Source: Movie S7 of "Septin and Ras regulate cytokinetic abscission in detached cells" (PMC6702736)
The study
Normal adherent cells need integrin-mediated attachment to complete cytokinesis. The authors compare human BJ fibroblasts (hTERT-immortalised, non-transformed), BJ cells expressing SV40 large T antigen (BJ-LT), and BJ-LT cells also expressing oncogenic HRas (BJ-LT-Ras). Cells in mitosis are collected by shake-off and cultured on fibronectin or in suspension, to follow cytokinesis and what happens to the cells afterwards.

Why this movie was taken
It is a second example of a BJ-LT-Ras cell in cytokinesis under non-adherent conditions. According to the methods, non-adherent cells were filmed in ultra-low attachment wells in medium with 1.2% methylcellulose, at 20× or 40×. Being unattached, cells can drift in the field. Single panel, transmitted light (phase contrast in the methods); no fluorescent marker is described for this movie. There are 21 frames, about 15 min apart, over about 5 h by the printed clock. Scale bar 20 µm.

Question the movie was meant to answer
How does cytokinesis proceed in a BJ-LT-Ras cell without attachment, and how do the cell's shape and the region between its two halves change over time?

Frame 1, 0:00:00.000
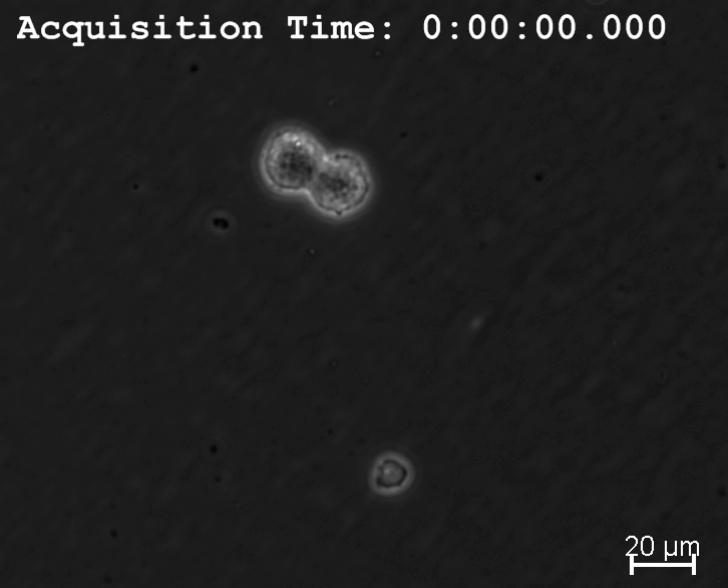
The system is a single Ras-transformed human fibroblast (BJ-LT-Ras) dividing with nothing to hold on to. After chromosome segregation, the spindle midzone and centralspindlin normally activate RhoA at the equator, where an actomyosin ring contracts and draws the membrane inward. The furrow closes down to a thin intercellular bridge packed with midzone microtubules, and ESCRT-III then cuts that bridge at abscission. In normal adherent cells, integrin attachment is needed to complete these last steps, both through signalling and because daughters that spread and crawl apart can pull on the bridge. In methylcellulose over a non-adhesive surface that traction is missing, so the movie probes how far the cell's own contractile and abscission machinery can go when oncogenic Ras is present.

The cell is already well into furrowing: two rounded, similar lobes, each about 20 µm across, meet at a symmetric waist of roughly 12 µm, as expected once the ring has narrowed the equator. The halves still abut broadly, with no drawn-out bridge. Phase contrast cannot show whether cytoplasm is continuous across the waist or whether partly overlapping lobes hide a narrower connection. Both lobes have nearly smooth outlines, so there is little blebbing, and neither has spread, consistent with the lack of attachment.

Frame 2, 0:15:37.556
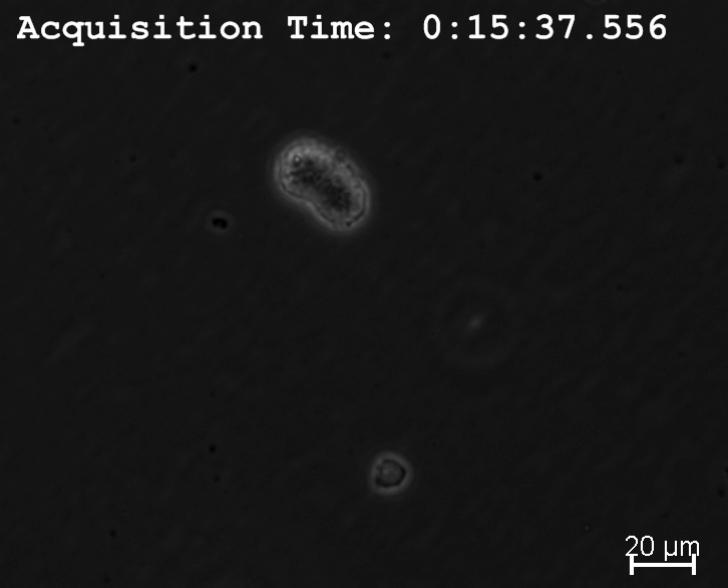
The two halves have come together into a single bean-shaped outline, so the furrow has not tightened into a thin bridge. The apparent waist has widened from about 12 to roughly 16 µm and the pair has shortened from about 35 to 32 µm. The indentation persists on one flank, while the other has almost filled in and looks slightly bumpy, as if small blebs or membrane folds lie there.

One reading is furrow regression: the ring loses tension, or its link to the midzone, before a stable bridge forms, and cortical tension in the lobes pushes cytoplasm back through the equator. In adherent-derived BJ fibroblasts a furrow can regress like this only before late ingression (PMC5823655). The dark granular interior running across the waist fits that but does not prove continuity. Alternatively, the daughters may have pressed together, as commonly happens in suspension, where unseparated daughter bodies of several cell lines quickly make close contact and look like one elongated structure (PMC3741384). The pair may also have tilted so its lobes overlap. A single frame cannot separate these. Neither abscission nor binucleation is visible.

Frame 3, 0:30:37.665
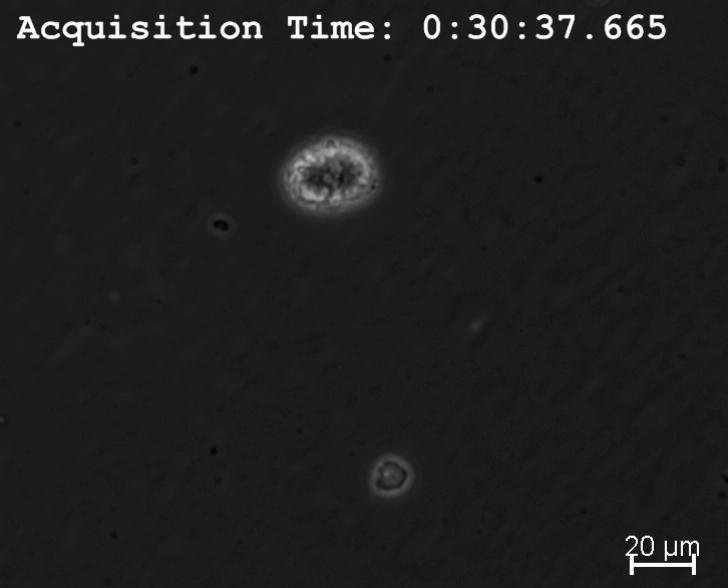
The pair is now at its most compact: the remaining indentation on one flank is gone, and the bean has become a single oval of about 28 by 23 µm. Furrow regression would give this shape, with ring tension falling and cortical tension rounding the two halves back together. So would two daughters pressed tightly together or seen partly end-on, because the oval is only slightly broader than one lobe was at the start, about 21 µm by the same outline. At this length two overlapping spheres of that size would show almost no waist, so the lost indentation does not by itself mean that cytoplasm has flowed back. A narrow connection could be hidden within the oval.

The periphery has also become coarsely textured, with bright knobs and folds all around a dark granular centre. If the cell has truly rounded up, it needs less surface than two lobes did and could store the excess membrane in folds or small blebs, but a focus shift could exaggerate this. Nuclei cannot be resolved, so binucleation remains unproven.

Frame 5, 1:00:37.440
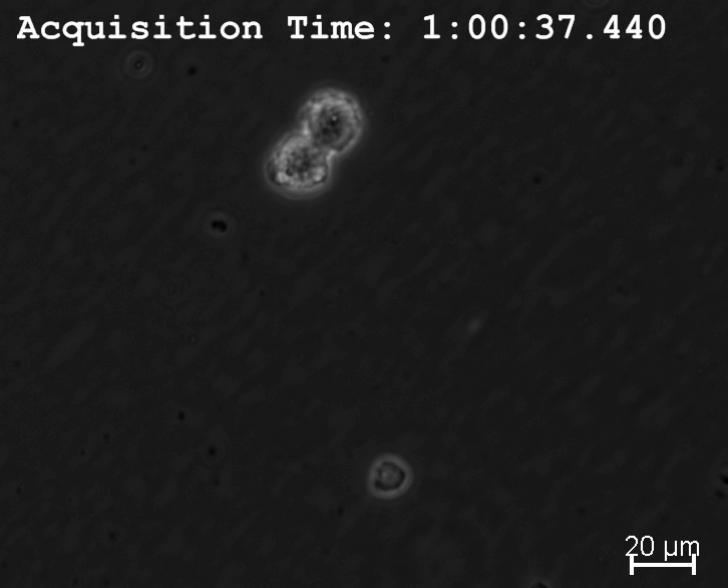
The pair has a two-lobed outline again, so the earlier loss of the waist was reversible. It first elongated from the compact oval to about 32 µm without a clear notch. Within the next 15 minutes a sharp indentation appeared on both flanks, leaving two similar lobes of about 20 µm joined across roughly 12 µm, with a total length of about 36 µm, much as at the start.

One explanation is that the equator kept or rebuilt active RhoA and actomyosin, so a slackened furrow ingressed a second time without traction from a substrate. The elongation before it fits renewed cortical polarisation. Alternatively, the daughters were never merged: they pressed together or overlapped, then rounded apart as their cortices stiffened. Lasting failure of the furrow is not established.

The contact is still broad, with no drawn-out bridge and no membrane line across it, so cytoplasmic continuity and abscission remain unresolved.

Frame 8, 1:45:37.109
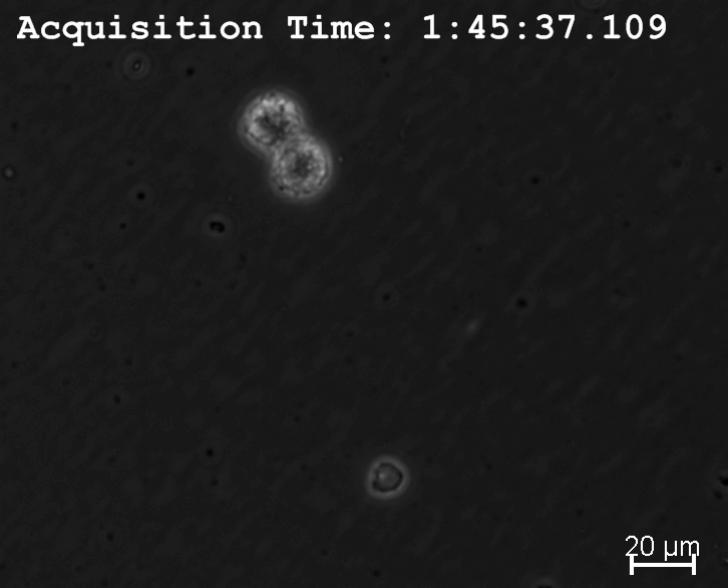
The two halves have held their dumbbell shape for 45 minutes, and during that time a boundary has become visible between them. At 1:15 the curved edge of one half spans the contact from notch to notch, and by 1:30 a sharp bright seam crosses it. This is what two apposed plasma membranes would give. In another unattached BJ-LT-Ras cell from the same study (Movie S6), a bright line appeared between the halves once the furrow had closed. Ingression has therefore probably gone to completion or nearly so between 1:00 and 1:30, with any remaining bridge hidden in the contact. An overlapping edge could look similar.

Now the straight seam is indistinct, but the rounded edge of one half arcs across the contact, so the lobes probably lie at different heights and partly overlap. Both remain about 19–20 µm across, and the waist varies without a trend.

The pair turns through about 110° as one unit while nearby particles barely move. The halves are mechanically coupled, by a persistent bridge, adhesion between daughters, or both. Slow cortical movements may turn them, but local drift is possible. No extended bridge is visible and abscission is unproven.

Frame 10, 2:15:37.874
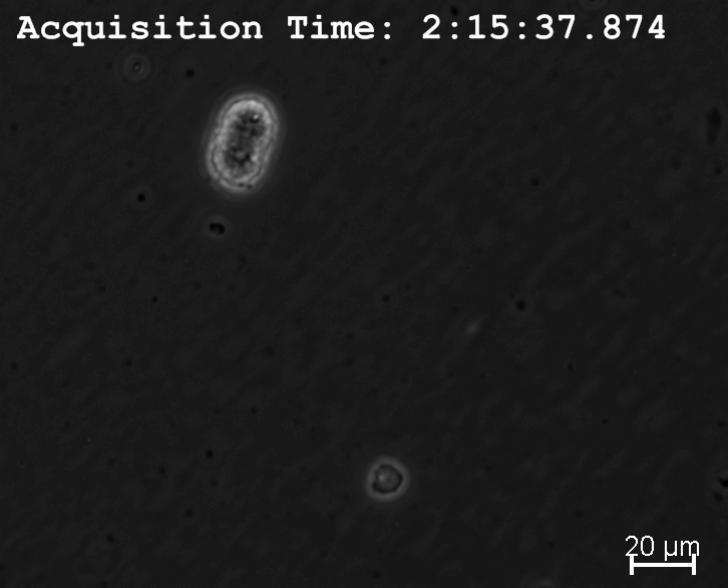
The two halves have closed up a second time after about an hour as a dumbbell, without drawing out a narrow bridge. The waist first widened to about 15 µm, with both notches still visible and the edge of one half overlapping the other. By 2:15 it is almost as wide as the lobes, about 19 µm, and the pair has shortened from about 34 to 30 µm, with only shallow dents left on its flanks.

Daughters pressing together, or partly overlapping, is now the better explanation, because membranes appeared to separate the halves at 1:30 and overlap preceded this closure. In methylcellulose, daughter lobes of other fibroblast-like cells also pack so closely that they cannot be told apart (PMC3741384). Backflow through a reopened equator remains possible if that seam was only an overlapping edge. Tilt may contribute too, because the pair has turned about 50° and shifted roughly 13 µm while nearby debris stayed put, and it is no broader than one lobe.

Two dark granular regions remain along the axis without a clear seam between them, but phase contrast cannot identify them as nuclei. Neither abscission nor permanent fusion is shown.

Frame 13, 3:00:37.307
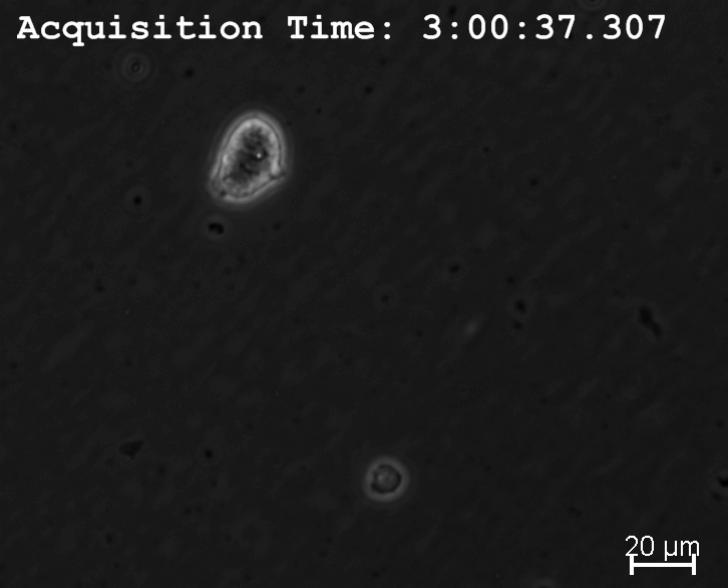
The two halves stay closed up and keep changing their joint outline without showing a two-sided furrow. At 2:30 a notch returned on one flank only. By 2:45 it was gone, leaving a straight capsule about 31 by 20 µm with a knobbly rim, and by 3:00 the outline is a compact wedge, about 28 µm long, one end broad and flattened. Nothing here is spreading, since there is no adhesive surface. Uneven actomyosin tension around the cortex could deform the pair this way, and so could one daughter rolling or flattening against the other.

The small kinked corner beside the broad end could be a membrane fold or protrusion, or the edge of one daughter overlapping the other.

The dark granular interior now shows no seam, but that is weak evidence for furrow regression. In an unattached normal BJ cell from the same study (Movie S3), the outline also passes between a waisted shape and a notched capsule as the cell turns, and the authors describe its furrow as maintained. Tightly pressed or tilted daughters joined by a hidden bridge would look the same here. Nuclei remain unresolved, so neither binucleation nor abscission can be claimed.

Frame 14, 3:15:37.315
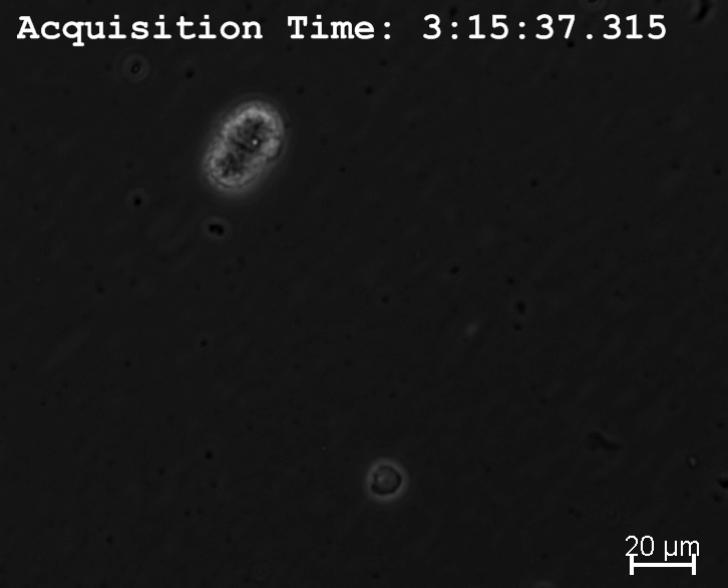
The two-part organisation has re-emerged, so the wedge was a passing change of shape and not a step towards one merged cell. Its flattened end has rounded off, leaving a capsule about 30 by 20 µm with a shallow dent on each flank. Probably whatever deformed the pair has eased, and a weak equatorial constraint shows again: either the boundary between two apposed daughters or residual ring actomyosin.

The dark granular interior is again grouped into two regions, one per half, narrowing towards the waist. Two regions would fit two daughters or a binucleate cell, and neither is identifiable as a nucleus.

A bright knob with a dark crease lies by the waist, roughly where the kinked corner was relative to the bright interior granule. It may be a bleb or membrane fold at the old furrow. The softer focus blurs the rim, and no bridge or abscission is visible.

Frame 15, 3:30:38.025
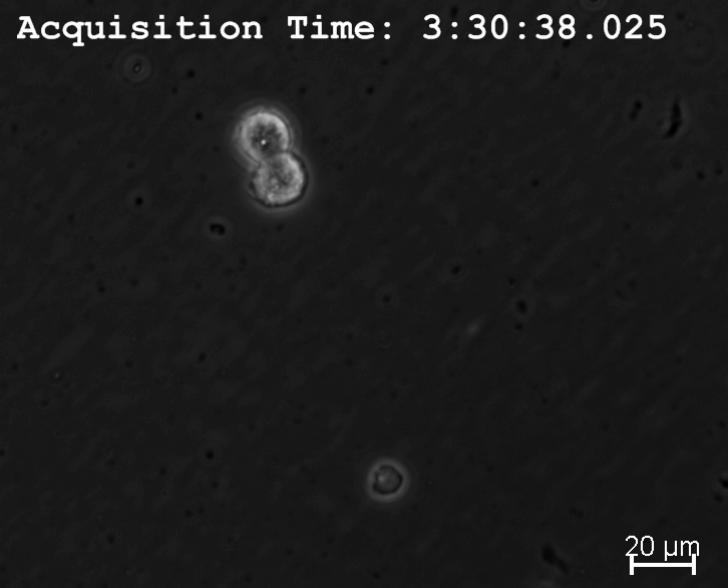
The two halves have separated into a sharp dumbbell for the third time, within a single 15-minute interval, so the long closed-up phase was not lasting fusion. The waist has gone from nearly full width to about 9–10 µm, with deep notches on both flanks, and the lobes are nearly round at about 16–17 µm.

Because the pair is still only about 30 µm long, it has pinched or rounded apart without being stretched. The near lobe's curved edge now runs across the contact, and the lobes differ in texture and rim, which suggests they lie at different heights and partly overlap. This favours two apposed daughters, probably tethered by a hidden narrow bridge, each rounding under its own cortical tension. Renewed contraction of a persistent ring in one continuous cell remains possible.

The pair has also turned about 50°, so tilt probably contributed to the merged appearance, but rotation alone does not explain the repeated reshaping. The bright granule remains in one lobe. No drawn-out bridge or abscission is visible.

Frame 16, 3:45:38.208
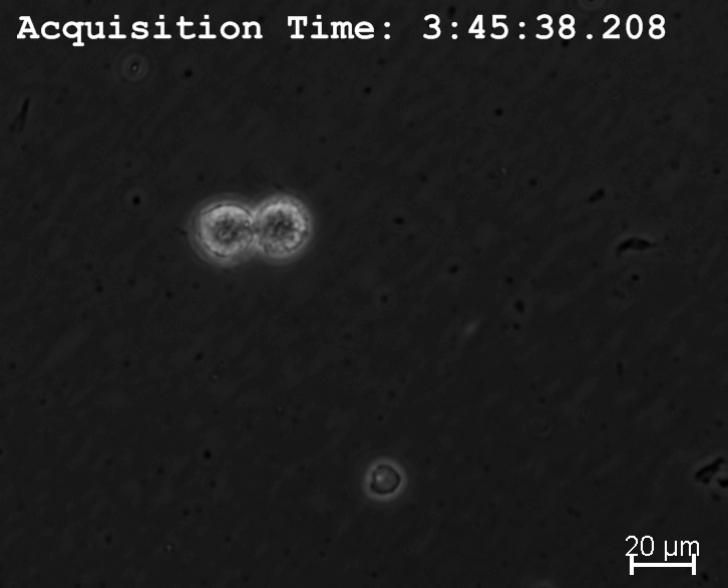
The two halves have kept their dumbbell for a second frame and now look more like two apposed daughter cells than one constricted cell. Each is round, about 17–18 µm across, with its own dark granular centre, and a paler zone separates those centres at a waist of about 10 µm. The inward-facing edge of one half is partly visible there, as expected if membranes lie between them. A narrow bridge could be hidden in the contact, but the small dark and bright details within it cannot be identified as a midbody.

The pair has lengthened by about 3–4 µm. Because both halves now look similarly focused, this is probably mostly the pair lying flatter, not daughters pulling apart.

It has also turned by roughly 75° and shifted about 22 µm. Most specks nearby have stayed put, but a piece of debris that had lain in place since the start has disappeared where the pair now sits, so the pair probably moves close to the well floor and covers or sweeps it along. Whether gentle flow or the pair's own cortical movements carry it cannot be told. Staying together through that move shows that the halves remain coupled, by a bridge, adhesion or both. Abscission is not shown, and earlier re-closures mean this shape may not last.

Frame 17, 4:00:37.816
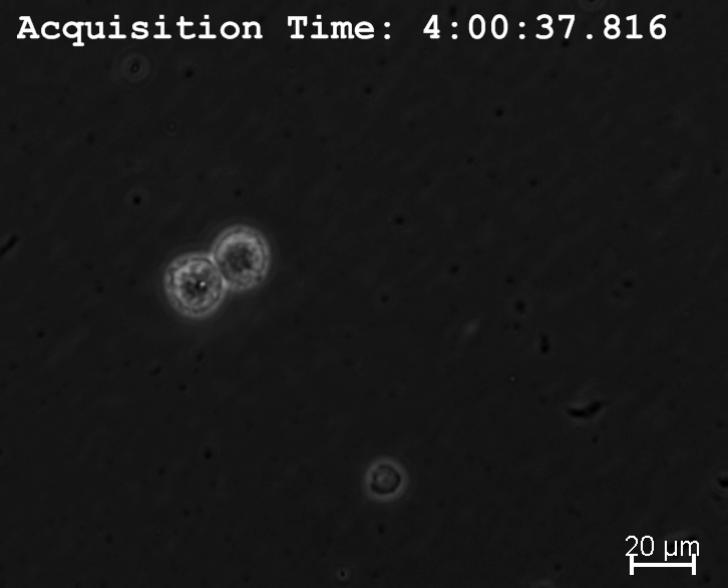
The two halves now look clearly like separate daughters pressed together, because a sharp seam crosses the whole contact from notch to notch, as it did at 1:30. The seam is what two apposed plasma membranes would give. Together with the two dark granular centres, each enclosed by its own complete rim, it makes broadly continuous cytoplasm less likely, although an overlapping edge is still possible. A narrow intercellular bridge could lie within the contact, where phase contrast would not reveal it.

The dumbbell has lasted 30 minutes this time. The waist remains about 10 µm and the pair about 33–35 µm long, so the daughters are neither reclosing nor pulling apart. Their size is also essentially unchanged, at about 18–19 µm each.

The pair has turned about 30° and moved roughly 16 µm past stationary specks, still as one unit. A bridge, daughter adhesion or both could hold it together, so abscission is not shown.

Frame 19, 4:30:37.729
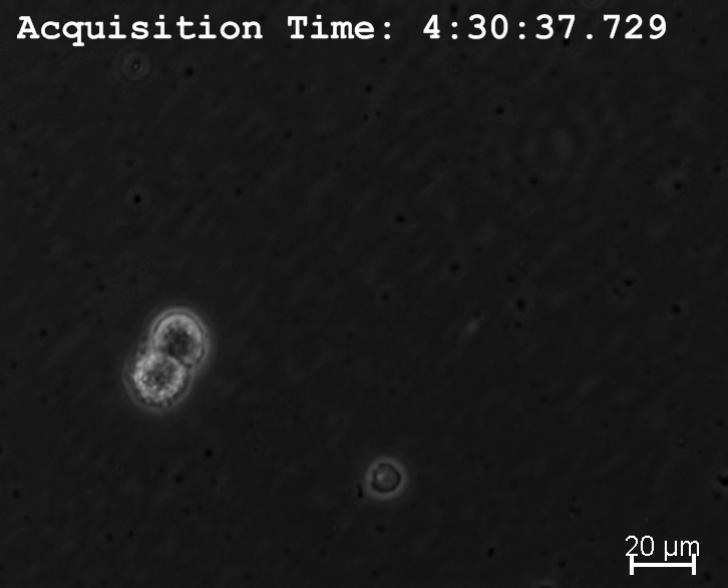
The two halves draw closer again, but this time the boundary between them stays visible, which suggests daughters pressing together or overlapping rather than cytoplasm flowing back through an open waist. By 4:15 their centres have come from about 17 to 13 µm apart, the straight seam has become indistinct, and one half is slightly elongated with a folded rim. By 4:30 the apparent waist has widened from about 10 to roughly 15 µm, yet the curved edge of one half still crosses the contact.

The halves now differ in texture, one coarsely granular and the other with a smooth bright arc around a dark centre, so they probably lie at different heights. Tilt could therefore explain much of the shortening from about 35 to 32 µm, although cortical tension or adhesion may also flatten them together.

The pair turns about 30° and travels roughly 30 µm past stationary particles without separating. It remains coupled, but a hidden bridge cannot be distinguished from adhesion after abscission.

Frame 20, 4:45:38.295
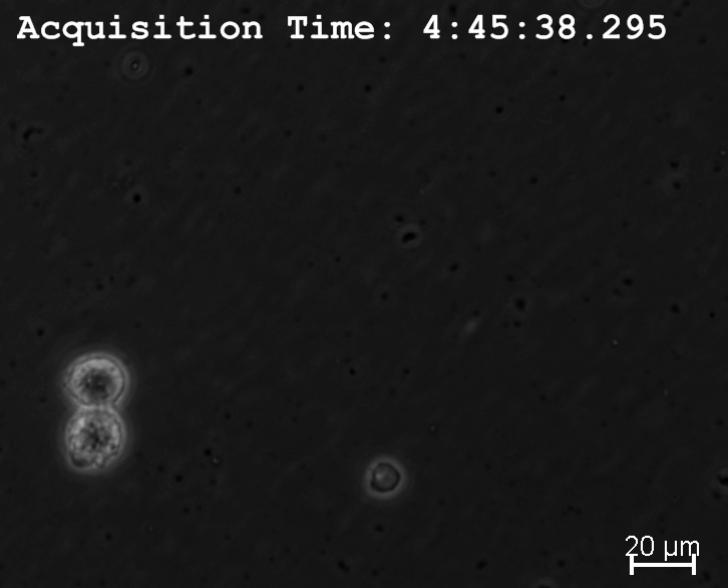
The daughters have rounded apart again into a full dumbbell, and the boundary between them persisted through the last approach, so that closeness was probably mostly overlap and tilt rather than cytoplasm flowing back. Their centres go from about 13 to 18 µm apart and the pair lengthens from about 32 to 37 µm. Each half is about 19–20 µm across, and the waist is back to roughly 11–12 µm. A bright line again spans the contact between two separately rimmed, dark-centred halves, favouring apposed membranes, although a narrow bridge could still lie within it.

The halves keep their different textures. The coarsely granular one has a rounded bulge and small knobs at its far end, probably blebs where its cortex is locally weak, while the other is smoother.

The pair turns about 30° and travels roughly 28 µm past nearly stationary particles, still joined. No drawn-out bridge or clear gap appears, so abscission remains unproven.

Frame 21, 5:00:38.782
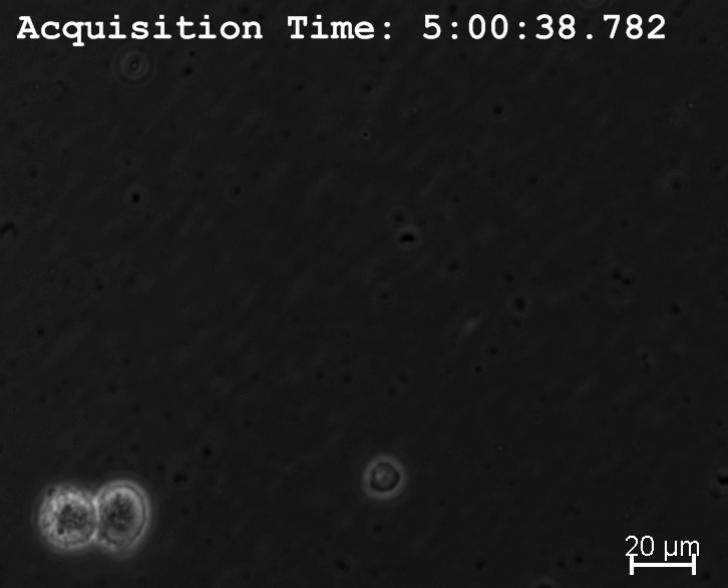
The daughters flatten against each other without merging, and the movie ends with them still paired. Their dark centres stay about 17 µm apart, yet the contact widens from about 11–12 to roughly 15 µm. Both halves become slightly broader across the pair's axis than along it, as when adhesion or a short tether presses two soft cortices together. A bright seam still runs from notch to notch between the two dark-centred halves, favouring apposed membranes over a reopened waist, though overlap could contribute.

The coarse half still has a knobbly far end and the other a smooth rim. The pair turns about 90° and travels roughly 33 µm past nearly stationary debris, still coupled.

Over five hours without attachment, the halves repeatedly closed up and rounded apart but never drew out a visible bridge. The final state looks most like two daughters, but phase contrast cannot tell whether a hidden bridge persists, so completed abscission is unproven, and early furrow regression is not excluded.

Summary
This Ras-transformed fibroblast divides without substrate traction, so its shape depends on its own cortical tension, equatorial actomyosin and any bridge or adhesion between daughters. At 0:00 furrowing was already well advanced, with two lobes of about 20 µm joined at a waist of roughly 12 µm and no line between them. The outline closed into a bean and then an oval by 0:30, and the dumbbell returned by 1:00. A boundary across the contact was first visible at 1:15 and was a sharp seam at 1:30. By 2:15 the halves had closed up again, and until 3:15 they formed a bean, capsule or wedge with no deep two-sided furrow. By 3:30 a sharp dumbbell had re-formed, and a seam crossed the contact again at 4:00. The halves drew closer at 4:30, rounded apart at 4:45 and flattened together at 5:00, never separating.

The pair is most probably two apposed daughters from about 1:15–1:30 onwards, so the second closure is better explained by pressing together, overlap and tilt than by cytoplasmic backflow. The first closure came before any seam and is more open: it could be a slackened, incomplete furrow or the same close packing. Transmitted light cannot decide.

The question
The movie answers this partly. Without attachment, the halves alternate between a dumbbell (0:00, 1:00–1:45, 3:30–4:00, 4:45) and closed-up forms (0:15–0:45, 2:15–3:15), ending as a flattened pair at 5:00. The region between them goes from a broad waist without a line, to no visible constriction, to a contact crossed by a seam (1:15–1:30). It then loses both notches and seam, and regains them, with the seam clear at 4:00, 4:45 and 5:00. No drawn-out bridge appears.

The seam favours completed or nearly completed ingression within about 1.5 h. In another unattached BJ-LT-Ras cell (Movie S6), a similar line appeared by about 0:30 as the furrow closed. Whether a narrow bridge persists is not shown, so abscission is unproven. Staying paired does not settle it, because cells in suspension rapidly form close contacts whether or not cytokinesis is complete (PMC3741384). In BJ fibroblasts, furrow regression is limited to stages before late ingression (PMC5823655), which argues against regression after 1:30. Oncogenic H-Ras was reported to promote anchorage-independent cytokinesis in human fibroblasts (PMC9791049), but this one cell cannot show what Ras contributes.

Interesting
1. The halves close and reopen repeatedly over hours, with reopening taking 15 minutes or less at 3:30. Shorter outlines generally have wider waists, as expected when two lobes overlap or press together, although a real furrow change would do the same. An unattached normal BJ cell (Movie S3), whose furrow the authors describe as maintained, also passes between waisted and capsule outlines. I am confident of the outline changes, but not of the cause. Three-dimensional membrane imaging, with photobleaching across the waist, would test cytoplasmic continuity.

2. The pair stays coupled while turning and travelling, by roughly 10–31 µm per 15 minutes after 3:30, past nearly stationary specks. A persistent midbody bridge or cell–cell adhesion could hold it. Coupling is well supported, but what drives the travel is unknown. Brief trypsin/EDTA, which removes other cell contacts but leaves the midbody link (PMC3741384), would separate the two, and tubulin with CHMP4B imaging would show the bridge.

3. The halves look different from 4:30, one coarse and knobbly, the other smoother. This may mean unequal cortical tension, with blebbing in one daughter. Confidence is low, because focal height could contribute. Z-stacks with cortical actin and phospho-myosin labels, and an early apoptosis marker, would test it.

